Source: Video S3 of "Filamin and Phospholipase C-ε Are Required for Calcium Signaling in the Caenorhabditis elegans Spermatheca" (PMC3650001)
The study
The authors film calcium in the spermatheca, the contractile tube that stores sperm, where oocytes enter from the ovary, are fertilized and normally leave through the spermatheca-uterine (sp-ut) valve into the uterus. They test several genes by mutation or RNAi.

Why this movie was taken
To look at calcium during the first ovulation in an anaesthetised animal fed RNAi against inx-12, which encodes a gap junction subunit (innexin). GCaMP3, driven by the fln-1 promoter, reports calcium in the spermatheca (brighter when calcium rises). Single panel, wide-field fluorescence, one focal plane, false colour: cool colours mean low intensity. The distal (ovary) side is to the right, the sp-ut valve side to the left; the oocyte comes from the right. Field 100 × 50 µm. Printed clock is minutes:seconds, 00:00 to 31:28, starting 30 s before oocyte entry; acquired at 1 frame per second, but many file frames are repeats (distinct images perhaps about 4 s apart). Playback is 20 times real time.

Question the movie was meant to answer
When inx-12 is depleted, where and when does calcium change across the spermatheca, and how does the oocyte move?

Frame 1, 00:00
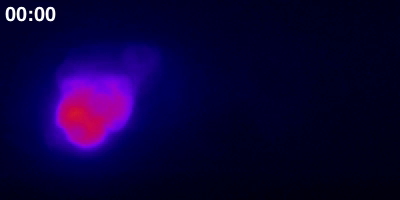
The spermatheca is a tube of thin, contractile cells (24 in known anatomy): a distal neck facing the ovary, a central bag, and the sp-ut valve leading to the uterus. Normally, ovarian sheath contractions push an oocyte through the neck, and its entry stretches the bag. In wild-type animals, entry triggers calcium release from the endoplasmic reticulum through IP3 receptors, and pulses and waves build across the tissue. Calcium drives actomyosin contraction, which has to be timed with valve opening so that the fertilized egg leaves toward the uterus. Gap junctions could carry calcium, IP3 or voltage between the cells, so depleting inx-12 tests whether the cells still respond as one tissue. Feeding RNAi may leave some subunit behind.

About 30 s before entry, the spermatheca is empty and folded into a compact, lobed mass roughly 20 µm across, with no oocyte stretching its wall. GCaMP3 is brightest on the valve side and fades into a dim extension toward the ovary, probably the neck. This need not mean high calcium: folded, overlapping cells stack their signal in wide-field, and reporter expression may differ between cells. This frame is therefore a baseline, and only changes from it will report calcium transients.

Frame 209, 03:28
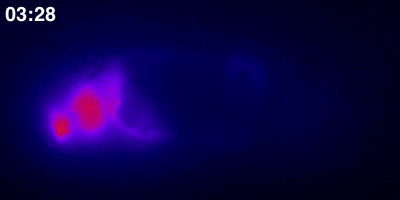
The oocyte has entered and unfolded the bag, and the first calcium responses are on the valve side. The tissue is still folded at 00:40, but from 00:44 its wall spreads along an unlabelled oocyte, over 30 µm long by 01:08. Stretching and unstacking of cells probably explain much of the dimming, which supports the earlier caution about overlap.

As the wall unfolds, the gathered proximal cells brighten by about 15%, peak near 00:52 and return to baseline by 01:24, probably a modest entry pulse with some crowding. By 01:36 a small, intense spot has appeared beyond them, probably the sp-ut valve constricting as its calcium rises, although sharper focus contributes. The spot holds until about 02:30, then fades slowly through 03:28 without spreading, so calcium is probably falling. In the paper's wild-type movie, entry likewise triggers a valve pulse, so this early step seems to survive inx-12 RNAi.

No strong wave crosses the bag, and the distal rim only flashes faintly near 01:12. The oocyte has not exited; the wall around it has edged a few micrometres toward the ovary, perhaps because the bag is still spreading over it or narrowing behind it.

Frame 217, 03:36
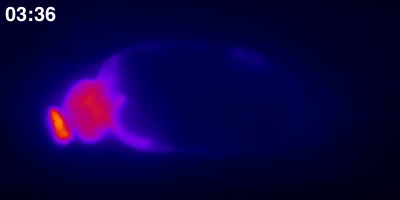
The spermatheca is still holding the oocyte behind a valve that looks closed, and these 8 s give no firm evidence of a new calcium pulse. The probable valve brightens and sharpens into a narrow band across the tube. The proximal tissue and the wall on both flanks of the oocyte sharpen at the same time, so refocusing probably explains much of the gain, especially in a structure this small. A modest calcium rise in the valve remains possible. The earlier fade to 03:28 may likewise have been partly focus drift, so the inferred calcium fall is weaker.

The clearer view shows the bag stretched around an oocyte nearly 50 µm long. Between oocyte and valve sits a rounded mass about 11 µm wide, probably proximal bag cells gathered together, which supports a narrowed exit. Most of the stretched bag stays dim and no wave travels along it, so the high signal remains confined to the exit side.

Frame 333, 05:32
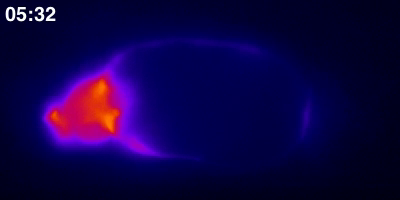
The proximal bag cells now give the first convincing sustained calcium rise outside the valve. Between 03:56 and 04:16 the oocyte-facing side of the gathered mass and a small knob beside it brighten, while the mass keeps its outline and the valve does not brighten, so refocusing or compaction alone is an unlikely cause. The mass then stays bright for over a minute while the knob fades, and the valve brightens gradually to 05:12. Sustained calcium release under stretch could explain this, keeping the proximal cells contracted.

The distal cells respond too, but faintly: the whole rim facing the ovary brightens for about 8 s at 04:20 and again at 05:00 while the mass stays steady. These are probably weak calcium pulses, though small local shifts in focus could add to them. No travelling wave links the two ends. That fits poor coupling after inx-12 RNAi, but doesn't prove it.

By 05:32 the valve band has given way to a small tip merged with the mass, and a faint strip appears at the distal end, perhaps near the neck. A tissue shift or focus change could cause both, so valve opening isn't established. The oocyte remains trapped.

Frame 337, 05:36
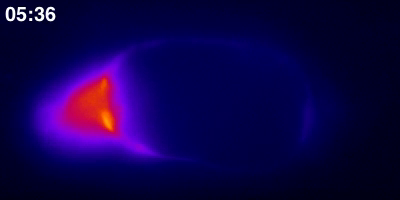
The spermatheca still holds the oocyte, and these 4 s show no secure new calcium event. The valve tip loses its sharp, bright core and becomes a diffuse glow reaching slightly farther toward the uterus. The far side of the gathered proximal cells, the upper bag wall and the distal strip all soften at the same time, so the tissue has most likely shifted out of the focal plane. A real calcium fall or relaxation in the valve can't be ruled out, but blur alone could look the same.

The proximal bag cells keep high GCaMP3 signal on their oocyte-facing side. One patch there brightens slightly while its neighbour shrinks, too small a change to call a pulse during a focus shift. The persistence does support the sustained calcium rise noted earlier, probably keeping these cells contracted.

The oocyte's distal boundary stays in place, so nothing indicates that it has started through the valve. The stretched bag remains dim, with no wave.

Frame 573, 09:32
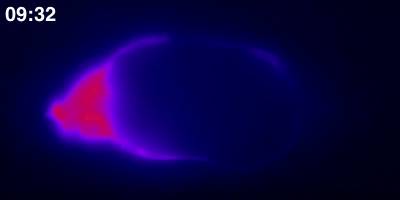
The proximal bag cells are slowly losing their high calcium signal while the oocyte stays trapped and the distal cells pulse weakly. The bright oocyte-facing patches fade steadily over nearly four minutes until the gathered mass is almost even. The mass keeps its outline and position, so the fall isn't explained by unfolding, and defocus is unlikely because its edges stay sharp from 06:16. Calcium is probably being pumped back into the ER or out of the cells, though photobleaching may contribute. The cells remain bunched, so falling calcium has not visibly released their contraction.

The probable valve returns as a compact tip by 06:16 and holds its signal as the mass dims, which supports the focus explanation for its earlier blur and gives no sign of opening.

The distal rim brightens for only 8–12 s at a time, roughly every 40 s, while the central upper wall lights separately, often 10–20 s later (rim at 08:08, wall at 08:20). Such repeated, local flashes are probably weak calcium pulses running from the distal end, the usual wild-type direction, though slight movement may add to them. At 09:08 the distal shoulder itself joins in. The distal boundary moves about 2 µm toward the valve without any oocyte exit.

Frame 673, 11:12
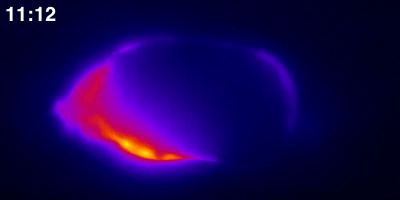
The proximal bag wall has started to pulse on one flank of the oocyte, with calcium rising and falling in bursts that grow. A single spot peaks at 10:00, dims by 10:24, then returns far brighter from 10:36, lengthening within 8 s into a streak that reaches back to the gathered cells. It falls again, and a stronger burst at 11:08 becomes a chain over 20 µm long by 11:12. The wall stays in place and in focus between bursts, so these are convincing calcium transients. Repeated ER release and re-uptake under continued stretch probably drives them, with each burst recruiting more neighbouring cells.

The upper wall and distal shoulder are active as well. Near 10:00 a faint brightening passes from the central upper wall (09:56) to the shoulder (10:08) and the distal rim (10:12), away from the valve. The central wall lights again at 10:40 with the flank, and the shoulder again at 11:04. Some spread between cells therefore survives inx-12 RNAi, and it runs in the opposite direction to the usual wild-type wave, though the signal is weak.

The valve tip dims without visibly opening, and the oocyte remains trapped, probably because one-sided contraction cannot expel it.

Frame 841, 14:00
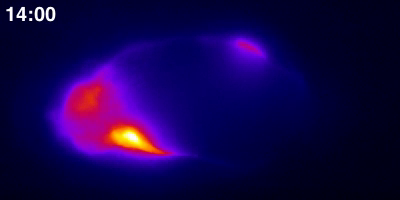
The spermatheca now pulses at both ends, at two different rates, and the proximal bag appears to be contracting hard. On the active flank, calcium peaks roughly every 20–35 s (11:36, 11:56, 12:20, 12:48, 13:16, 13:52), and the lit chain of cells gathers into a short, thick patch. The neighbouring upper group rounds up and begins its own pulses at 13:12 and 13:44. Shortening concentrates the reporter, so the gain probably combines calcium rise with actomyosin contraction.

The distal shoulder fires only about once a minute (12:08, 13:04, 13:56). Before the 13:04 pulse a wave can be followed: the upper wall next to the gathered cells lights at 12:48, the signal moves along the wall, and the shoulder lights by 13:00, covering about 30 µm at roughly 2 µm/s. Cells thus remain coupled enough to pass some signals, but this one runs from the valve side toward the ovary, the reverse of wild type. Stretch could also trigger neighbouring cells in turn.

The distal boundary shifts about 3 µm toward the ovary from 13:04 and the shoulder is drawn about 5 µm toward the valve, while the valve tip stays dim without visible exit. Contraction is probably pushing the oocyte back toward the neck, though return to the ovary isn't established.

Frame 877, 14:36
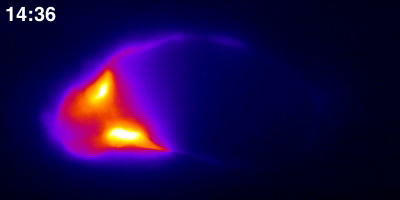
Both flanks of the proximal bag now hold high calcium together, so the contraction is no longer one-sided. The gathered cells on the previously weaker flank, already pulsing in the last interval, brighten sharply at 14:04–14:08, too fast and with too little change in outline for compaction alone, and stay high through 14:36. The first flank also stays bright, suggesting that calcium release outpaces re-uptake in both groups.

The stretched wall beside the second flank lights just after them, near 14:08, peaks at 14:12, fades by 14:24 and starts to brighten again at 14:36. The distal shoulder is already fading when this begins. The order, gathered cells first and adjoining wall next, fits signal spreading outward from the valve side rather than arriving from the shoulder. Residual coupling probably carries it, though separate stretch responses remain possible.

The oocyte's faint distal boundary moves about 3 µm farther toward the ovary, and the valve tip stays dim without visible exit. This weakens my idea at 11:12 that one-sided contraction explains the trapping; a closed valve is now likelier.

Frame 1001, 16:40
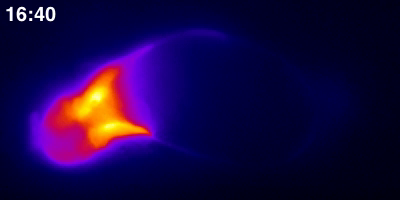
The proximal bag cells have moved from separate pulses into a sustained contraction that spans the exit side of the tube. The two gathered groups stay bright throughout, but from 15:36 their peaks soften while the tissue between them brightens, joining them by 16:00. Calcium may be spreading or rising in the intervening cells, though cells crowding together would look similar. The outer contour pinches in, and the lower flank's pointed end draws about 5 µm toward the valve, consistent with actomyosin shortening.

The stretched wall still carries waves. At 14:36–14:40 the upper wall beside the gathered cells lights, by 14:44 the signal has reached the central wall, and at 14:52 it ends as a compact pulse at the shoulder, while the wall nearer the exit dims. Calcium therefore travels from the contracted cells toward the ovary, opposite to the wild-type wave. The shoulder fires again at 15:52, about a minute later, as before.

The shoulder patch also slides about 5 µm toward the valve, so contraction is pulling the upper wall back over the oocyte. The valve edge moves about 4 µm toward the uterus without visible exit. The oocyte's faint distal boundary shows no clear further retreat, so this squeezing is probably loading a closed valve.

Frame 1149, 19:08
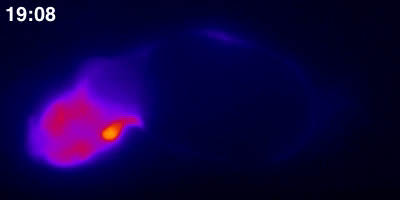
The proximal bag's joined contraction is breaking up, and the oocyte is still not expelled. By 17:28 the upper-flank cells lose GCaMP3 signal along the arm reaching up the wall, leaving a rounded patch that fades by 18:44. The wall beyond it changes from pinched to bulging outward, so these cells have probably relaxed and been re-stretched as calcium fell. Unstacking may exaggerate the dimming. The contraction I called sustained at 16:40 was therefore temporary.

The lower flank behaves differently: its cells thin to a strand while a compact knob at the base brightens until 18:44, and the strand's end draws in about 2 µm. Local calcium release and contraction probably persist there.

The distal shoulder keeps its rhythm of about one pulse a minute (16:48, 17:44, 18:48), each of similar strength, even as the proximal cells change state. At 18:44 the stretched proximal tissue brightens almost together with the shoulder, and both dim by 19:08 while the knob stays sharp, arguing against defocus. Some coordination may thus survive, though this time no front is resolved. The valve shows no opening and the distal boundary hardly moves.

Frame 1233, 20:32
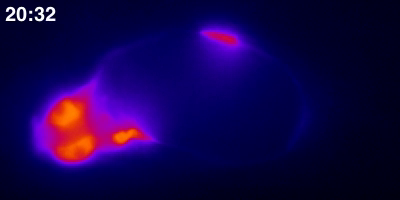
The proximal cells have renewed their calcium release, so the breakup at 19:08 was a pause rather than the end of activity. The gathered mass stays moderate until 19:52, then two lobes brighten by 20:04 and strengthen through 20:16, staying high at 20:32. The lower-flank knob does the opposite, dimming at 20:16, which argues against a common focus change and suggests that neighbouring cells still cycle semi-independently. Crowding may add to the gain as the mass becomes more compact.

The distal shoulder pulses strongly at 19:44 and again at 20:32, keeping close to its rhythm of about a minute. The first of these comes before the mass starts to rise and the second when it is already high, so the shoulder doesn't depend on proximal release. The wall between them stays dim, so a relay isn't shown in either direction.

The lower strand's end moves outward and away from the valve by several micrometres, mostly by 19:52, although its knob is bright. That flank is probably being re-stretched by the oocyte, which weakens my claim at 19:08 of persisting contraction there. The upper contour narrows again near the exit, but the distal boundary shifts only about 1–2 µm and no oocyte exit is visible.

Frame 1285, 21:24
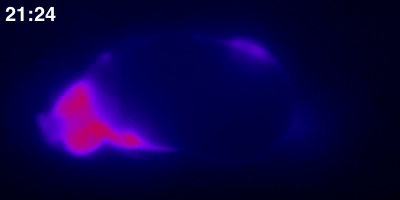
Calcium now seems to travel a short way along the lower flank toward the valve, while the rest of the proximal bag recovers from its last release. The gathered lobes fade steadily from 20:40, but the knob dips and then flares at 20:56. By 21:08 its signal reaches back along the arm, the peak moves toward the mass by 21:16, and at 21:24 only the arm's base keeps a slight gain. The opposite trends in lobes and knob argue against defocus. A faint strip on the wall beyond the strand lights at 20:48, before the knob, but a dark gap leaves that link unproven.

This spread runs toward the valve, the wild-type direction, unlike the upper-wall waves of 12:48 and 14:36, so local coupling persists but its direction isn't fixed. It dies out at the mass, perhaps because those cells are refractory.

As calcium falls, the mass flattens, the strand stretches about 5 µm farther along the oocyte and the distal boundary shifts about 2 µm toward the valve. The oocyte is probably settling back into relaxing proximal tissue. The distal shoulder is just starting to brighten at 21:24, and no exit is visible.

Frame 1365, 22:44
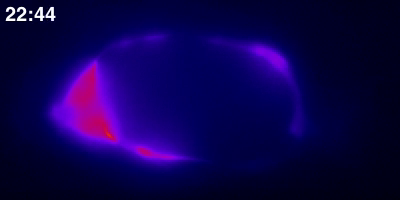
After the last local wave, the spermatheca goes through a quiet phase and then fires again on the lower flank and the distal shoulder. The shoulder pulses strongly at 21:28 as the arm and knob fade, then only a faint flicker crosses the upper wall near 22:12, consistent with calcium being pumped back into the ER. The lower strand brightens by 22:32 and flares by 22:44, when an intense streak also appears at the facing corner of the proximal mass. That corner can evidently respond again, which fits my refractory guess, but the dimmer gap leaves cell-to-cell spread unproven.

The shoulder is rising strongly again at 22:44, more than 70 s after its last clear pulse. Its intervals have been about 50–65 s since 10:08, so the pacing cells seem to have skipped or nearly skipped a beat during the quiet phase. The upper wall gains little.

Between 22:16 and 22:32 the mass's rounded corners become points joined by a straight oocyte-facing edge, probably cells pulled taut around the oocyte, though sharper focus contributes. The valve tip and the shoulder both shift a few micrometres toward the ovary, so much of the organ has probably moved or re-stretched. The oocyte remains inside.

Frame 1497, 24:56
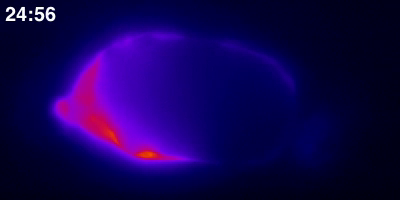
The distal shoulder and the proximal lower flank now fire in sequence, the shoulder first. The shoulder peaks at 22:48, 23:36 and 24:32, about 50 s apart. After each pulse the lower distal wall brightens 4–8 s later (22:56, 23:40, 24:40), and the lower flank peaks about 16–20 s after the shoulder (23:04, 23:52, 24:52). The facing corner of the proximal mass brightens with the flank. This repeated order suggests that signal passes around the distal end and back toward the valve, the wild-type direction, so coupling probably persists. The wall between stays dim in places, and cells paced separately could keep a similar lag. The flank also fires once out of turn, at 24:20.

At 24:56 the mass has thinned into a crescent whose oocyte-facing edge curves inward, and the upper wall bulges out. The oocyte is probably pressing into this tissue and stretching it, despite its high calcium.

The valve tip becomes a brighter, rounded knob from 24:12, perhaps from rising calcium and constriction, perhaps from focus. A faint spot beyond the distal boundary, possibly the neck, soon blurs. The boundary moves only about 1 µm toward the valve, without visible exit.

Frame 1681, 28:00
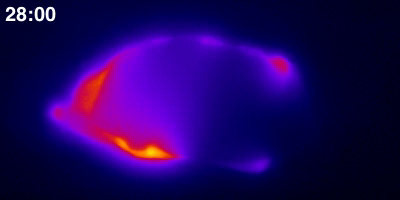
The distal cells have switched from brief pulses to a sustained calcium rise, and the bag now seems to be opening toward the ovary rather than the uterus. The shoulder's pulses first crowd together, about 20 s apart (25:16, 25:36, 26:00, 26:20), then fuse. Its arc gathers into a compact spot near the distal end by 26:20, brightest at 27:28, probably calcium-driven shortening that also concentrates GCaMP3. From 27:40 this spot slides back, about 8 µm along the wall by 28:00, while the opposite distal rim, faint at 27:00, brightens and draws back too. The dim gap between them roughly doubles, suggesting that the neck is being pulled or pushed open around the oocyte.

The proximal lower flank, after its own pulses up to 26:20, falls to a low at 27:12 and climbs from 27:20, some 20 s before the distal spot starts to slide. The upper flank follows from about 27:50. The lower strand shortens about 3 µm, so contraction is probably squeezing the oocyte against a valve that still shows no opening. Return toward the ovary, unproven at 14:00, is now likelier, but the unlabelled oocyte can't be seen crossing the gap. The staggered rise fits spread from one flank to the other, or shared mechanical strain.

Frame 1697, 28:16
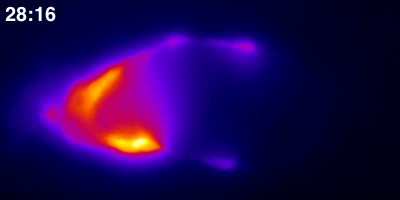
The spermatheca is now pulling back along the oocyte, as its proximal cells contract under their highest calcium since about 17:00. Both distal lips slide some 8–9 µm toward the valve in 16 s, almost steadily after 28:04, while the gap between them widens to nearly 30 µm. The valve tip shifts only 1–2 µm the other way, so the tube itself is shortening rather than drifting. A very faint, curved rim remains beyond the retreating lips. The oocyte carries no reporter, so this rim is probably very thin, stretched distal tissue still covering its leading end; light scattered at the oocyte's edge is the alternative. Either way the oocyte isn't moving with the lips, which strengthens the case for return toward the ovary.

The lower flank, rising since the last interval, peaks at 28:16, while the upper flank jumps from 28:04 and is still climbing; the tissue between them fills in. Calcium release and actomyosin shortening probably reinforce each other here, with crowding adding to the GCaMP3 gain. The upper distal spot dims as it moves, so the neck is more likely being drawn back than driving the movement. No front is resolved. A hazy, out-of-focus glow spreads beyond the valve from 28:08, but nothing shows the valve opening or the oocyte entering the uterus.

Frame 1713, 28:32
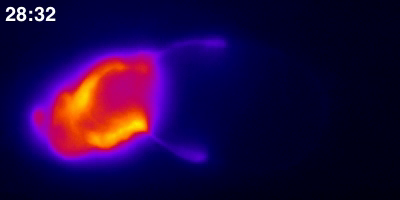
The spermatheca keeps sliding back along the oocyte, so the oocyte's return toward the ovary is now well supported. Both distal lips retreat about 7 µm toward the valve at a nearly constant rate, while the very faint curved rim around the oocyte's leading end stays put or edges 1–2 µm toward the ovary. More than half the oocyte now lies beyond the thick lips. It may not be free, because the rim appears to continue from the upper lip as a thin arc, probably stretched neck tissue still draped over it. The gap between the lips stops widening, as expected if the oocyte's widest part is already passing through.

The valve tip also shifts about 3 µm toward the uterus, so the movement combines recoil of the whole organ with further shortening. The proximal cells crowd into a compact mass; the lower flank falls from its 28:16 peak as the upper flank reaches its own at 28:32, and GCaMP3 signal extends between the two. Calcium thus stays broadly high and probably sustains actomyosin contraction, although crowding adds to the gain. The dimming lips are probably passive.

The haze beyond the valve at 28:16 is largely gone by 28:20, so it was not a sign of oocyte exit.

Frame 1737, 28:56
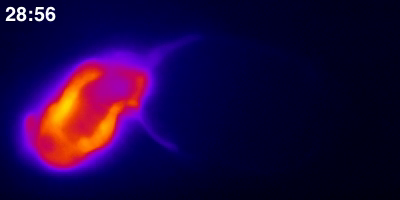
The spermatheca's thick wall has now withdrawn from most of the oocyte, and its retreat is slowing. Both distal lips slide another 6–7 µm toward the valve over 24 s, with the upper one clearly slowing after 28:48. The very faint ovary-side rim hardly moves and is fading, and roughly three-quarters of the oocyte's length probably lies beyond the lips. The lips stay about 28 µm apart and thin into tapered strands that lead toward this rim, so very thin neck tissue probably still surrounds the oocyte. Complete release isn't shown.

Behind the oocyte, the proximal cells close together: the lower flank's corner swings about 4 µm inward, and a sharp rim links the flanks by 28:48. This is probably actomyosin contraction and refolding as the load leaves, with folding concentrating GCaMP3 along the rim. Calcium stays high in both flanks but no longer builds: the lower flank's tip fades to a small knob and the tissue between the flanks dims. The valve moves about 2 µm toward the uterus with the tilting organ and shows no opening.

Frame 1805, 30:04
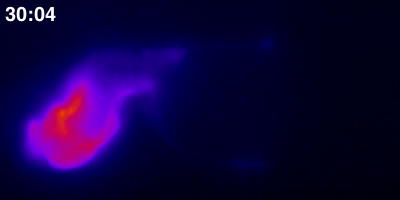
The spermatheca is recovering from its expulsive contraction as calcium falls across the tissue, starting on the oocyte-facing side. The rim linking the two flanks dims by 29:20, the lower flank follows through 29:52, and the upper flank keeps the last, shrinking peak at 30:04. The valve-side outline stays sharp and in place, so defocus doesn't explain the fall; calcium is probably being cleared, though thinning of the distal tissue may add to its dimming. The valve shows no opening.

The lips' retreat nearly stopped while calcium was still high: the upper lip slides only 3–4 µm toward the valve, then leans inward by 30:04, perhaps as the neck begins to narrow.

Faint spots now flank the oocyte farther toward the ovary. The upper one appears at 29:04 where the faint rim had been, and moves about 10 µm toward the valve by 30:04, joined to the lip by a thin line at the end. These spots are probably the true edge of the stretched neck, gathering as it slides off the oocyte's leading end, although sheath cells can't be excluded. If so, final release began only after the proximal contraction had passed its calcium peak.

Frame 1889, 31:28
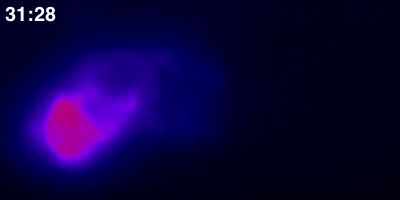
The spermatheca has now probably let go of the oocyte: its stretched distal tissue slides off and closes, most likely leaving the oocyte on the ovary side. At 30:16 a thin, curved sheet joins the lower lip to the faint distal spot, as if cupping the oocyte's rounded end. Both spots move about 10–12 µm toward the valve by 31:00, and their gap narrows from roughly 30 to under 20 µm. The distal tissue then thickens into a short, dim pouch that barely changes afterwards. This continuity supports the spots being the spermatheca's true edge rather than sheath cells.

GCaMP3 keeps falling and evens out across the proximal mass, so elastic recoil, rather than a new calcium pulse, probably drives this closure. The valve tip stays compact through 31:12; defocus blurs it at 31:28.

Overall, this animal's cells still fire strongly, and signals still pass between neighbours, but the two ends keep different rhythms and the waves change direction. The oocyte seems to return to the ovary while the valve never visibly opens. One anaesthetised animal can't show whether poor coupling is the cause.

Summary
The spermatheca is a contractile tube that the oocyte stretches on entry. ER calcium release is known to drive its actomyosin contraction, which must be timed with valve opening. The folded tube unfolds around the oocyte from 00:44. An early signal at the probable valve (01:36) gives way to a sustained rise in the proximal bag cells (from about 04:16), which fades by 09:32 while the distal rim flashes weakly. From about 10:00 two rhythms coexist: the proximal flank bursts every 20–35 s at first, and the distal shoulder fires about once a minute until about 25:00. Contraction spans the exit side around 16:00, then breaks up by 19:08. From 25:16 the shoulder's pulses crowd together and fuse, the lower and then the upper flank surge (27:20–28:32), and the distal lips part and slide back along the oocyte. As calcium falls, the thin distal tissue slides off and closes (29:04–31:00). The oocyte most likely returned to the ovary.

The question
Partly answered. Calcium changes most strongly in the proximal bag, and rhythmically at the distal shoulder. Spread between cells survives, but its direction varies: along the upper wall from the valve side toward the ovary (12:48–13:04, 14:36–14:52, about 2 µm/s), and toward the valve along the lower flank (20:48–21:16). From 22:48 the lower flank repeatedly follows the shoulder by 16–20 s. In the paper's wild-type movie, distal pulses recur about every 20 s and spread toward the valve, which opens from about six minutes. Here the oocyte enters from 00:44, stays trapped for about 27 minutes, and appears to leave backwards. Its return is inferred, because it is unlabelled. One anaesthetised animal can't attribute this to inx-12 depletion.

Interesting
1. The two ends keep different rhythms, and waves reverse (12:48–24:52). Weakened coupling may let several groups of cells act as pacemakers, so the leading group changes. The timing is clear; the cause is a guess. Map waves in many control and inx-12 animals, then restore inx-12 only in distal or proximal cells.

2. The lower flank surges before the distal lips part, and the valve tip stays compact throughout (27:20–28:32). Successful exit is known to need coordinated distal contraction and valve dilation [PMC11518831]. Proximal contraction against a closed valve may therefore expel the oocyte backwards. I am moderately sure of the order and of the closure, less of valve calcium, because focus drifts. Label the oocyte membrane, neck actin and valve, then relax the valve optogenetically.

3. Calcium persists under stretch, then falls and evens out as the tube leaves the oocyte (28:32–31:28). Stretch may sustain calcium release. This is tentative: the fall begins before full release, and folding and bleaching alter GCaMP3 signal, since compact regions look brighter even with calcium-insensitive GFP in the paper's control. Inflate and deflate dissected spermathecae while imaging a ratiometric sensor, with and without IP3 receptor function.

